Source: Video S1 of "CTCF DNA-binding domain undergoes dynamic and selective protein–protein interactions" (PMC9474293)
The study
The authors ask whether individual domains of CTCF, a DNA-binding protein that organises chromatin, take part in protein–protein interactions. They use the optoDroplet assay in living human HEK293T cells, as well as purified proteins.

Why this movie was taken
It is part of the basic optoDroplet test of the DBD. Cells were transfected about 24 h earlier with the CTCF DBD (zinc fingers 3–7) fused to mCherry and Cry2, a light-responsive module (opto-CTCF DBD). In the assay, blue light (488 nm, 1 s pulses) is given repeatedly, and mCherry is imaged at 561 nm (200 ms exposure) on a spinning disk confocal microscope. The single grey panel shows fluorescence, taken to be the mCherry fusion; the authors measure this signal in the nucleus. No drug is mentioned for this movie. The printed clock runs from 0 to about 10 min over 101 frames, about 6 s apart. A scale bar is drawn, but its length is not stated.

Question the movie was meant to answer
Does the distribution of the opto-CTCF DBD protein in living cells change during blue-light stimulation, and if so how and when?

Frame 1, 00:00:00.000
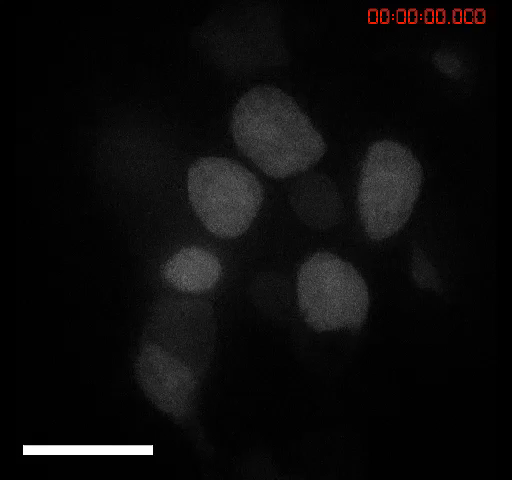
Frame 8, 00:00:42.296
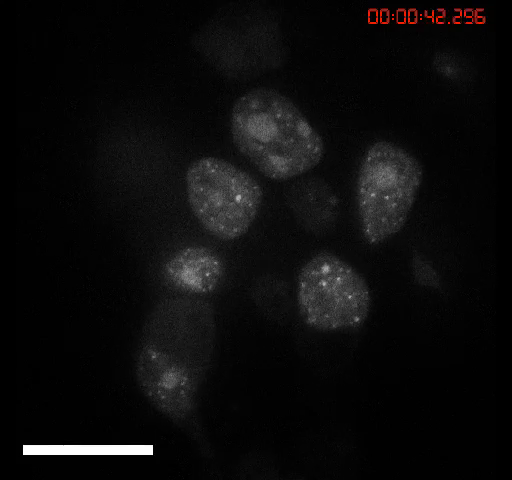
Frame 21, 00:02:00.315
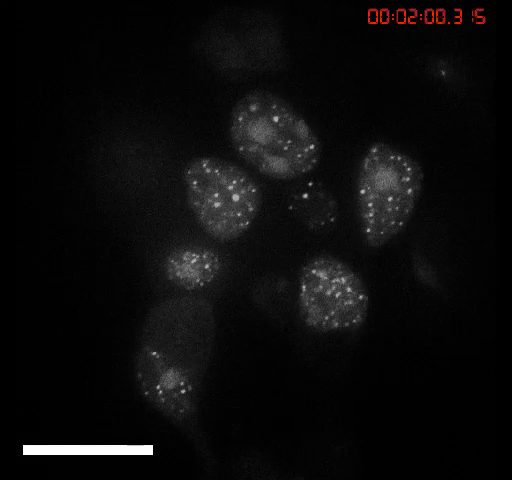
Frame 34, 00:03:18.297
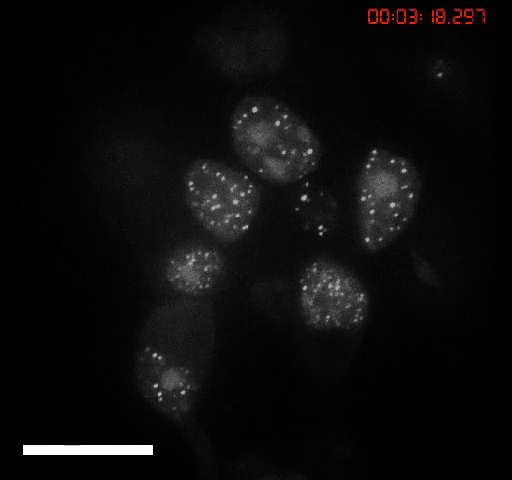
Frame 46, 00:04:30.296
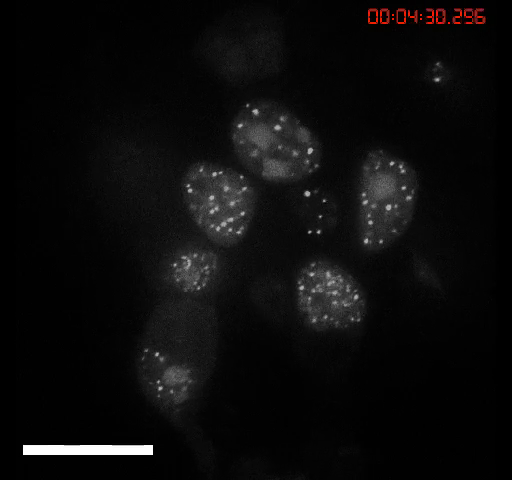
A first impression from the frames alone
The nucleus with the least protein condenses, although it starts below the level that stays dissolved in bright nuclei. Seen: the central nucleus is several-fold dimmer than its neighbours at the start. It still forms foci by about 54 s, and these look about as bright as foci in bright nuclei, with almost no haze left around them. The bright nuclei keep a haze clearly brighter than the central nucleus ever was; the notes put their nucleoplasm loss at only about a tenth by 2:00. Known: one-component phase separation predicts a shared saturation level, with no droplets below it. Inference: no single threshold fits these cells. Assembly may depend on DNA, RNA or a limiting partner, or much of the protein in bright nuclei may be DNA-bound or otherwise unable to assemble. The main alternative is that the plane cuts only a cap of this nucleus, so its apparent dimness understates its concentration.

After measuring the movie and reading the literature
A dim nucleus condenses; bright ones stay hazy
Under blue light, one nucleus with about a quarter of its neighbours' protein signal formed bright spots, while the four bright neighbours kept a diffuse glow about three times the dim nucleus's starting level, so the measured signal shows no single threshold shared by these cells.

What could not be tested comes first. These are single planes with unknown display scaling, so neither true concentration nor the cause of the haze can be measured.

The observation itself holds, for one dim nucleus against four bright ones. Before light acts, the central nucleus has net 10.4 grey levels against 39.5-45.6. It does not look like the cap of a normal nucleus: its edge is as sharp as theirs, and while foci form the in-plane total stays near its starting value. The first clear focus appears at about 54 s. By frame 46 its brightest foci match those of bright nuclei and its haze has fallen from 12 to 7.

The four bright nuclei lose 17-25% of their haze by 2 min, more than the first reader's tenth, and then stay near 32-37, about three times the dim nucleus's start. At frame 46 this haze persists at least 7 px from any detected focus, with medians of 31.7-35.5 in 4 of 4, so in-plane blur is not the reason. The test is weaker in the top nucleus at frames 21 and 61. Foci above and below the plane remain a serious rival.

The exact comparison cannot be made in the other movies, which start after activation. A weaker form repeats in both multi-cell ones: among 12 and 7 unclipped nuclei with foci, haze is nearly proportional to total, with slopes 0.89 and 0.98. The dim nucleus's larger condensed share (0.46 against 0.15-0.19) does not repeat.

The likeliest reading is that much nuclear protein cannot join foci: bound to nucleic acid, in nucleoli, not activated, or in small oligomers. The paper shows that nucleic acid inhibits DBD droplets and that optoDroplets exclude DNA-binding-competent DBD. Yet no single mechanism fits all three movies, and none was tested.

Brightness alone does not predict assembly. Cytoplasm slightly brighter than the dim nucleus had no focus in the sampled region at any of five frames, although one cytoplasmic focus appears late nearby; this signal may not be intact fusion protein. Three other dim objects also stayed focus-free, but they look out of focus or cytoplasmic.

The text and figures examined do not report this. The principle, that condensates with several components do not buffer their dilute phase, is known. What remains is a modest, uncalibrated case. Calibrated z-stacks of many nuclei, repeated with a DNA-binding-deficient DBD and several light doses, would decide it.

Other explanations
1. Out-of-plane and unresolved foci inflate bright haze (about 30% as the main cause). For: haze proportional to total is what blur gives; bright nuclei have 21-27 spots per plane and only 15-19% of signal in resolved foci. Against: in-plane blur fails the distance test at frame 46. Blur from above and below the plane is not testable here.

2. Cap of a normal nucleus (about 5%). For: section about 2,380 px against 4,350-5,840. Against: edge as sharp as in bright nuclei, foci sharp, in-plane total conserved.

3. Slow kinetics (about 5%). For: bright haze falls slowly throughout. Against: only 0-3 levels change between frames 21 and 46 in the four nuclei.

4. Display scaling (about 5%). Gamma or offset changes ratios, not order: raw bright haze (43-51 at frame 46) exceeds the dim start (about 21).

5. Cry2-mCherry alone. The paper's Cry2-only control is almost entirely without foci (Figure 1B), and opto-NTD forms none (S1B; Figure 2C), so the module alone is an unlikely cause. Cytoplasm of equal brightness stays almost focus-free, compatible with a nuclear factor, but that signal may be cleaved tag, autofluorescence or out-of-focus light.

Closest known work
Nearest opened: PMC8289413 (Chattaraj 2021), theory and simulation in which dilute-phase buffering fails for heterotypic condensates, and which describes Riback et al. 2020 titrating single components in cells and finding thresholds not fixed. Same: free level rises with total. Different: other proteins, calibrated titration. Left as new: only that opto-CTCF DBD nuclei show this in uncalibrated intensity. Riback 2020 itself was not opened.

PMC9474293 (source, opened): DNA suppresses DBD clustering; no expression-haze analysis.

PMC11194110 (passages opened): CTCF zinc fingers mediate clustering on DNA curtains and clusters recruit RNA; no cellular threshold.

PMC12642399 (abstract only): import receptors lower free RNA-binding protein in the dilute phase; different system.

Shin 2017 (optoDroplet method) was not found in the searches.

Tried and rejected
First segmentation gave no output; dim-nucleus mask of a check included background and is not used. Automatic segmentation of other movies split nuclei and mixed in cytoplasm, so hand-placed ellipses replaced it. A check slopes (1.01, 0.99) included clipped nuclei; without them 0.89 and 0.98. 'Dim nuclei condense a greater share' did not repeat. Cap explanation disfavoured by edge sharpness and conservation. In-plane blur disfavoured at frame 46, but the top nucleus at frames 21 and 61 and the bottom-left nucleus gave low values where fixed ellipses probably cross edges. A lower threshold suggested by focus-free dim objects could not be established: they look out of focus or cytoplasmic.

